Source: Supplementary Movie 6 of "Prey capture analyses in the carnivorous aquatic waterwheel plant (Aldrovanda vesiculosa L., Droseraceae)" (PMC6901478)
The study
The authors film encounters between underwater snap-traps of an Australian ecotype of Aldrovanda vesiculosa and live water fleas (Daphnia longicephala), and analyse the movements of trap and animal. A trap has two lobes joined by a midrib, with infolded, toothed rims; each lobe has a central three-layered region and an outer one-layered region, separated by an enclosure boundary. Sensory trigger hairs lie inside, in the central region. Foliar bristles stand next to the trap.

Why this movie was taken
It is one of 14 recorded encounters. A single cut trap from the seventh whorl is fixed in a 3 ml water-filled cuvette at 24 °C with 6-day-old Daphnia (about 8 per ml, so others may pass through view). Daphnia swim with their second antennae and have a compound eye and tail spine. Single greyscale view through a horizontal stereomicroscope, no stain. Recorded at 1,000 frames per second, played at 20; 201 frames, probably 1 ms apart. No clock. Scale bar 1 mm.

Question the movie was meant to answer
How do the animal and the trap lobes move during the encounter, and where does the animal end up relative to the trap?

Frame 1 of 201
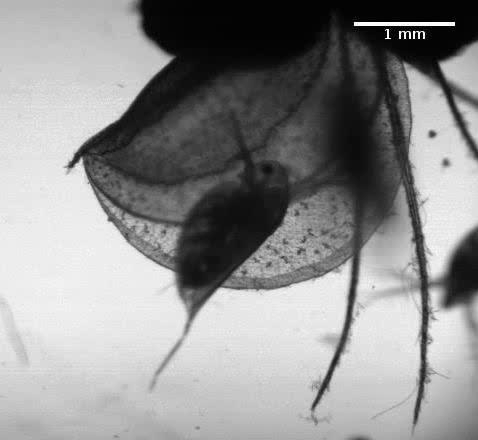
The waterwheel plant's snap-trap is still open, with a water flea at its mouth. Its two lobes are joined along the midrib. In the lobe facing us, the dense three-layered central region gives way across the enclosure boundary to a translucent one-layered outer region, dotted with small structures that are probably glandular hairs and ending in an infolded rim. Bristles hang beside the trap.

Other work shows that bending a trigger hair in the central region excites the trap electrically. Motor cells near the midrib then probably lose turgor, and the midrib bends as stored elastic stress is released. This small deformation is amplified into lobe closure within tens to about a hundred milliseconds, so 1 ms sampling should resolve both the snap and any escape stroke.

The Daphnia's head, with its dark compound eye, and its raised second antenna overlap the central region, where the sensory hairs lie. The rear of its carapace and its tail spine extend beyond the rim. A side view cannot prove that the body is between the lobes, and no hair contact is visible, so whether the trap has already been triggered is unknown. A second Daphnia beyond the bristles is probably a bystander. The test is whether closure outpaces the animal, and on which side of the rim it ends up.

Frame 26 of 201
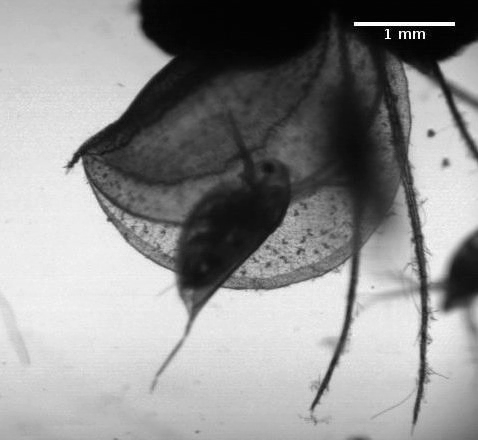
The trap remains open and the Daphnia is coasting rather than stroking. Over about 25 ms the rim of the facing lobe, its enclosure boundary and the midrib keep their positions, so the midrib has not yet visibly bent. Either no trigger hair has been sufficiently stimulated, or the trap is in the silent delay between excitation and movement; these frames cannot separate the two.

The Daphnia's head advances by only about 0.02 mm and its raised second antenna shifts barely more, while the tail spine hardly moves. This suggests slow passive drift. In other recordings, Daphnia beat their antennae about 3–5 times per second (PMC3966788), so a pause this long fits the gap between strokes and gives no sign of alarm. The head and antenna still overlap the central region, so the next stroke could probably sweep the antenna against a hair if it lies between the lobes.

The neighbouring Daphnia holds its antennae out and sinks by about 0.03 mm, a little over 1 mm/s, as a slightly dense animal would between strokes.

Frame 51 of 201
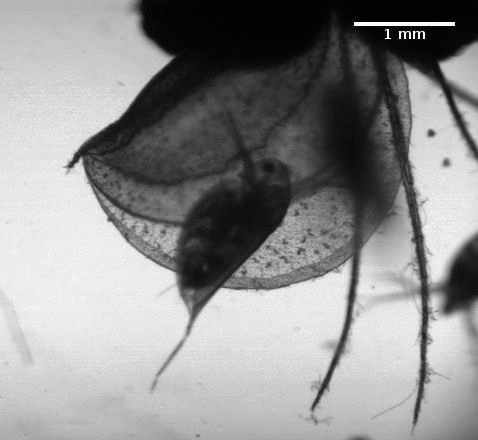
The trap is only now starting to spring. Its midrib, enclosure boundary and infolded rim still keep their shape and position about 50 ms into the recording. From about 46–50 ms, however, the blurred fringe of the less exposed lobe, beyond the facing lobe's rim, begins to pull back. This is probably the first swing of that lobe, mostly along our line of sight. If so, the trap has already been excited and motor-cell turgor is probably changing, although no hair contact can be seen and the midrib bend is still too small to show in profile.

The Daphnia makes no stroke. Its raised second antenna stays cocked and its head, carapace and spine hold station to within about a hundredth of a millimetre, so even its earlier slight drift has almost stopped and it gives no sign of sensing the trap. The neighbour keeps sinking by roughly 0.03 mm, about 1 mm/s. That the animal at the trap does not sink likewise hints that it is supported, perhaps by contact with the lobe, though residual upward motion or local water flow could also balance its weight.

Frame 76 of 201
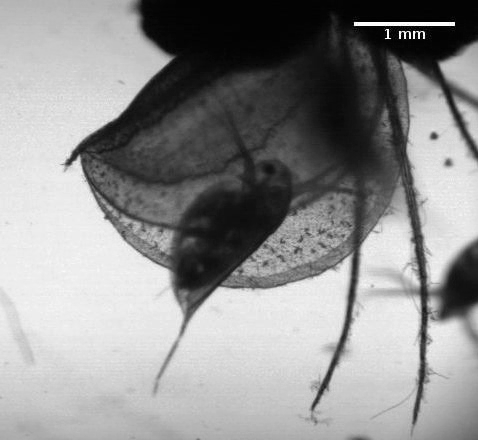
The trap has now fired. The less exposed lobe swings first, largely along our line of sight: its blurred fringe retreats by about 0.1 mm between 51 and 62 ms and faster after that, and its edge beside the Daphnia's head sharpens from about 70 ms as it nears focus. The midrib tip and the facing rim start to shift only at about 66–72 ms and have moved by just 0.03–0.04 mm. Motor cells near the midrib have probably lost enough turgor to start the bend that releases stored elastic stress; a small midrib bend giving a large lobe swing is the amplification described for this trap (PMC9330566). The stimulus remains unseen.

The Daphnia's second antennae make no escape stroke. At about 70–76 ms its rear jolts about 0.05 mm toward the midrib tip while its head hardly moves, so it pivots, probably pushed by a lobe or by displaced water; nearby particles begin drifting outward at the same time. A lobe edge now crosses its carapace, consistent with a lobe in front of it, though the carapace is translucent. Its spine still projects past the rim.

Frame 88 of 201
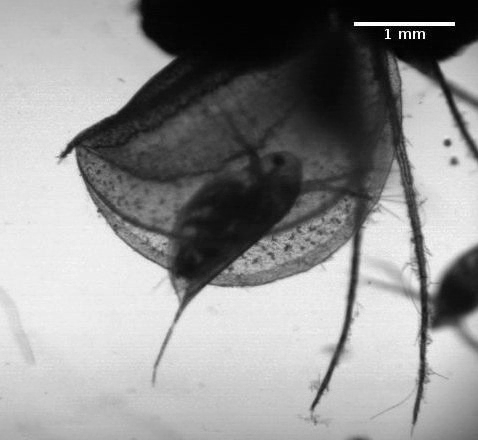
The trap is in the fast part of its snap. The less exposed lobe swings toward its partner, its edge advancing about 0.15 mm at 15–20 mm/s beside the Daphnia's head, and from about 82 ms the facing rim also moves abruptly inward. The strip covered by only one lobe therefore narrows by roughly 0.2 mm. The midrib tip lifts nearly 0.1 mm, consistent with the midrib bending as motor cells lose turgor and stored elastic stress is released.

The prey moves inward, its head by about 0.12 mm and its rear and spine by about 0.1 mm. The body also lengthens slightly in view, so the closing lobes may be turning it flat between them. Both second antennae swing backward, the raised one by about 15°, and setae of the other now project past the rim. This could be drag on a body pushed forward by the lobes, or a weak stroke that itself drives the animal deeper; the two cannot be separated here.

Two particles beside the trap move outward, averaging about 13 and 5 mm/s, showing water leaving the narrowing gap. The neighbouring Daphnia moves head-first as its antennae start to sweep back, the beginning of a swimming stroke. The captured side is favoured, but rear carapace and spine remain outside.

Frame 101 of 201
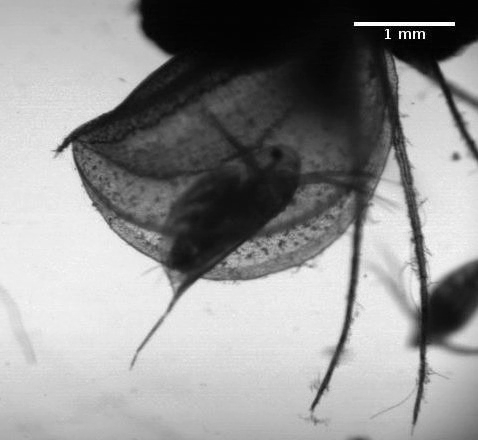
The trap is still closing, but its visible movement has slowed. The edge of the less exposed lobe has nearly stopped, and most of the remaining motion is the facing rim moving in by about 0.1 mm before about 97 ms, so the strip covered by only one lobe narrows by less than 0.1 mm in 13 ms, against roughly 0.2 mm in the previous 12 ms. The midrib tip rises another 0.07 mm. Probably most of the readily released elastic energy is spent, or the prey's body and the draining water now resist the lobes.

The captive Daphnia travels with the trap: its head moves 0.07 mm and its rear about 0.1 mm in nearly the same direction as the midrib tip and facing rim, with little further pivot, as expected of an animal now gripped. Only the spine swings, its tip sweeping over 0.25 mm toward the midrib tip. The raised antenna turns backward by several more degrees, pushed, dragged or beating weakly, but drives no outward movement. The rear lies across the rim, with the spine outside.

One particle still streams outward at about 20 mm/s until it passes behind a bristle; another slows to about 5 mm/s and turns, so outflow is uneven. The free neighbour continues its stroke, antennae sweeping backward as it advances head-first by about a quarter of a millimetre.

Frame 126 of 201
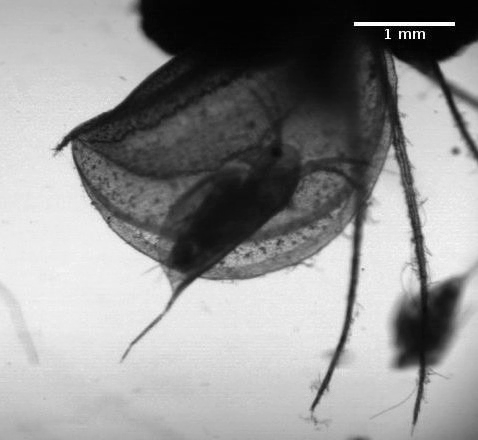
The trap has reached a near standstill with its prey held. After a slight rebound at about 107–113 ms, the lobe edges and rims creep by only about 0.03 mm and the midrib tip by 0.01–0.02 mm, so the fast release of elastic stress is largely over. The outgoing particle slows to about 5 mm/s as it leaves view and its neighbour to about 2 mm/s, as expected once the lobes no longer squeeze water from the trap. Slow tightening along the line of sight could go unseen.

The Daphnia now probably struggles. From about 104–108 ms its raised antenna swings forward over the head, base first and branches trailing, with branch tips moving roughly half a millimetre; this looks like a recovery stroke, which readies the limb for the next backward beat. The other antenna bows and its setae withdraw from beyond the rim. The antennal base crosses the eye, which itself hardly moves, while the carapace shows a wider pale band, suggesting a small roll about the long axis. Head and rear barely travel and only the spine swings, by about 0.1 mm; the spine still projects past the rim.

The free neighbour completes its backward stroke and advances nearly 0.3 mm, showing what the same limbs achieve in open water.

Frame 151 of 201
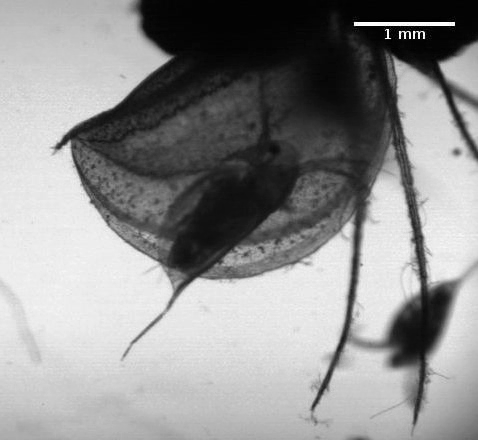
The trap now works as a static cage: its rim, enclosure boundary and lobe edges stay within about 0.02–0.03 mm over 25 ms, so the rapid bending phase has ended. In other studies, a slower narrowing follows the snap and presses the trap into a sickle-shaped cavity where digestion takes place (PMC7671111); this interval is too short to show it.

The captive Daphnia still moves its limbs but gains no ground. Its raised antenna reverses like a whip: the shaft starts back toward the midrib tip by about 0.15 mm while the long branch's tip is still travelling forward by about as much, so the bent limb straightens and its branches draw into line. This is the turn from forward recovery to backward beat. The other antenna straightens slightly. The eye shifts only about 0.03 mm and the spine tip hardly moves, so the body is probably wedged, with the spine still outside.

The free neighbour makes its recovery stroke. One antenna unfolds as a bent loop, its base leading and its tip straightening last. Folding probably lowers drag, fitting a body that moves under 0.1 mm without visibly being driven backward.

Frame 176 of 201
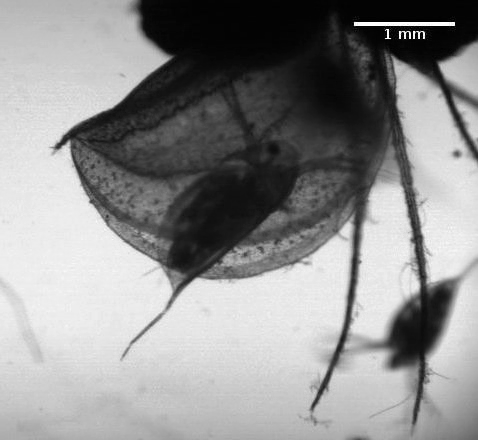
The captive Daphnia beats its antenna backward inside a trap that no longer moves visibly. Its raised antenna, now straight, swings steadily toward the midrib tip, with the ends of its branches travelling about 0.3 mm and separating again. The other antenna unbends and pushes its setae back past the rim. In free Daphnia, power strokes use extended antennae and spread setae, while recovery strokes fold them (PMC3966788), so this backward sweep is probably a power stroke. The lobes leave the limb room to travel, yet the stroke gives no escape.

The eye, head and tail spine stay within a few hundredths of a millimetre. A free animal should be driven forward by such a beat, so lobe contact probably holds the carapace. The pale space along the carapace margin partly darkens, perhaps as thoracic limbs move within it or as the body rolls slightly back.

If the antenna lies between the lobes, its protruding setae and the spine mean the rims are not yet sealed. The free neighbour also extends its antenna and spreads its setae, almost stationary and apparently ready for another stroke.

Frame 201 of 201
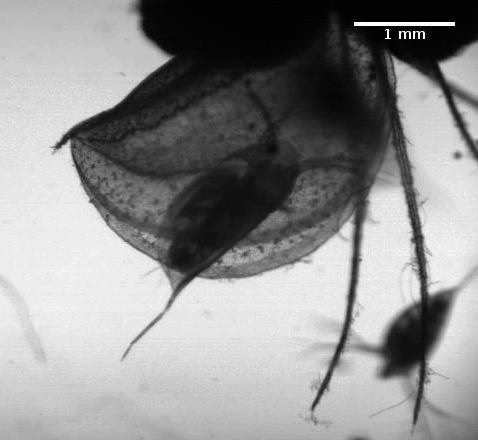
The trap holds its prey to the end of the recording, and the captive Daphnia starts another antennal cycle without gaining ground. Its raised antenna finishes its backward stroke, moving about 0.1 mm more by about 182 ms, then pauses. From about 190 ms it moves forward over the head by roughly 0.2 mm, its basal part bending across the eye while the branches trail, as expected when muscles at the base drive a flexible limb through water in a recovery stroke. The previous forward swing began about 80–85 ms earlier, so the captive beats at roughly 12 per second. That exceeds the usual 3–5 per second and lies within the range, up to 23, reported for escaping Daphnia (PMC3966788), although this is a single cycle.

The midrib, lobe edges and rims do not visibly move, and neither do the carapace and spine. Lobe contact therefore probably still holds the body. The head ends over the central region, but the rear margin and spine cross the rim, so capture is mechanical but unsealed. Slower narrowing would have to follow, and later escape cannot be excluded.

The free neighbour drifts about 0.1 mm head-first, spreading its antennal branches without a clear power stroke.

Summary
The waterwheel plant's trap turns touch into rapid movement. Other work shows that bending a trigger hair excites the trap electrically, motor cells near the midrib then lose turgor, and the bending midrib releases stored elastic stress and closes the lobes. This movie shows only the mechanical result. At about 1 ms per frame, the trap stays open for nearly 50 ms while a Daphnia hovers almost still, its head and antenna over the central region; no hair contact is visible. The less exposed lobe, still out of focus, starts to swing at about 46–50 ms, and the midrib tip and facing rim follow at about 66–72 ms. Closure is fastest at about 72–92 ms, when a lobe edge advances at 15–20 mm/s, the midrib tip lifts and particles stream outward. It is largely over by 97–101 ms; only creep remains by 126 ms. The Daphnia moves inward and pivots during closure, its antennae swinging partly backward. A large forward swing follows at about 104–126 ms, then a backward beat to about 182 ms and another forward swing; none frees it. The slower narrowing described elsewhere lies beyond the recording.

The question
The movie answers this partly. The lobes visibly close in about 50 ms (frames 48–100), within the 20–100 ms reported for this species (PMC9330566), but mainly along our line of sight, so gape angle and true speed cannot be measured. The Daphnia barely moves beforehand (frames 1–51), moves inward and pivots during closure (76–101), then beats its antennae without gaining ground (104–201). It ends held by the trap, probably between the lobes, with its head over the central region, its rear margin across the rim and its spine and some antennal setae outside. Frames 101, 151 and 201 show this partial enclosure best. Hair contact, the trigger time and eventual retention remain unresolved.

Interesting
First, the Daphnia makes no large antennal swing until closure has mostly finished; during the snap its raised antenna turns backward by only about 20°. Its escape response may be slower than the snap, or its limbs may be pinned. Once held, it beats at roughly 12 per second, faster than the usual 3–5 (PMC3966788), which suggests alarm. The delay is clear, its cause uncertain; timing responses to touch and to controlled water jets, with and without restraint, would separate these.

Second, the prey moves inward while particles beside the trap stream outward. Lobe contact may outweigh the expelling flow, or the partial backward swing of the antennae may be a stroke that carries the animal, which faces into the trap, deeper. The movements are clear, the balance of forces a guess. Particle tracking from two angles, with inert prey-sized beads, would test it.

Third, the lobes stop with a strip about 0.4 mm wide still covered by only one lobe and the spine outside. The prey's body may block closure, or every trap may pause here before narrowing. In a failed capture from the same study (Supplementary Movie 11), the emptied trap closes to a much thinner strip, which favours blocking, although the trap and viewing angle differ. Empty traps triggered by hand, and longer recordings with spined and spineless Daphnia, would decide this and show whether the spine aids escape.

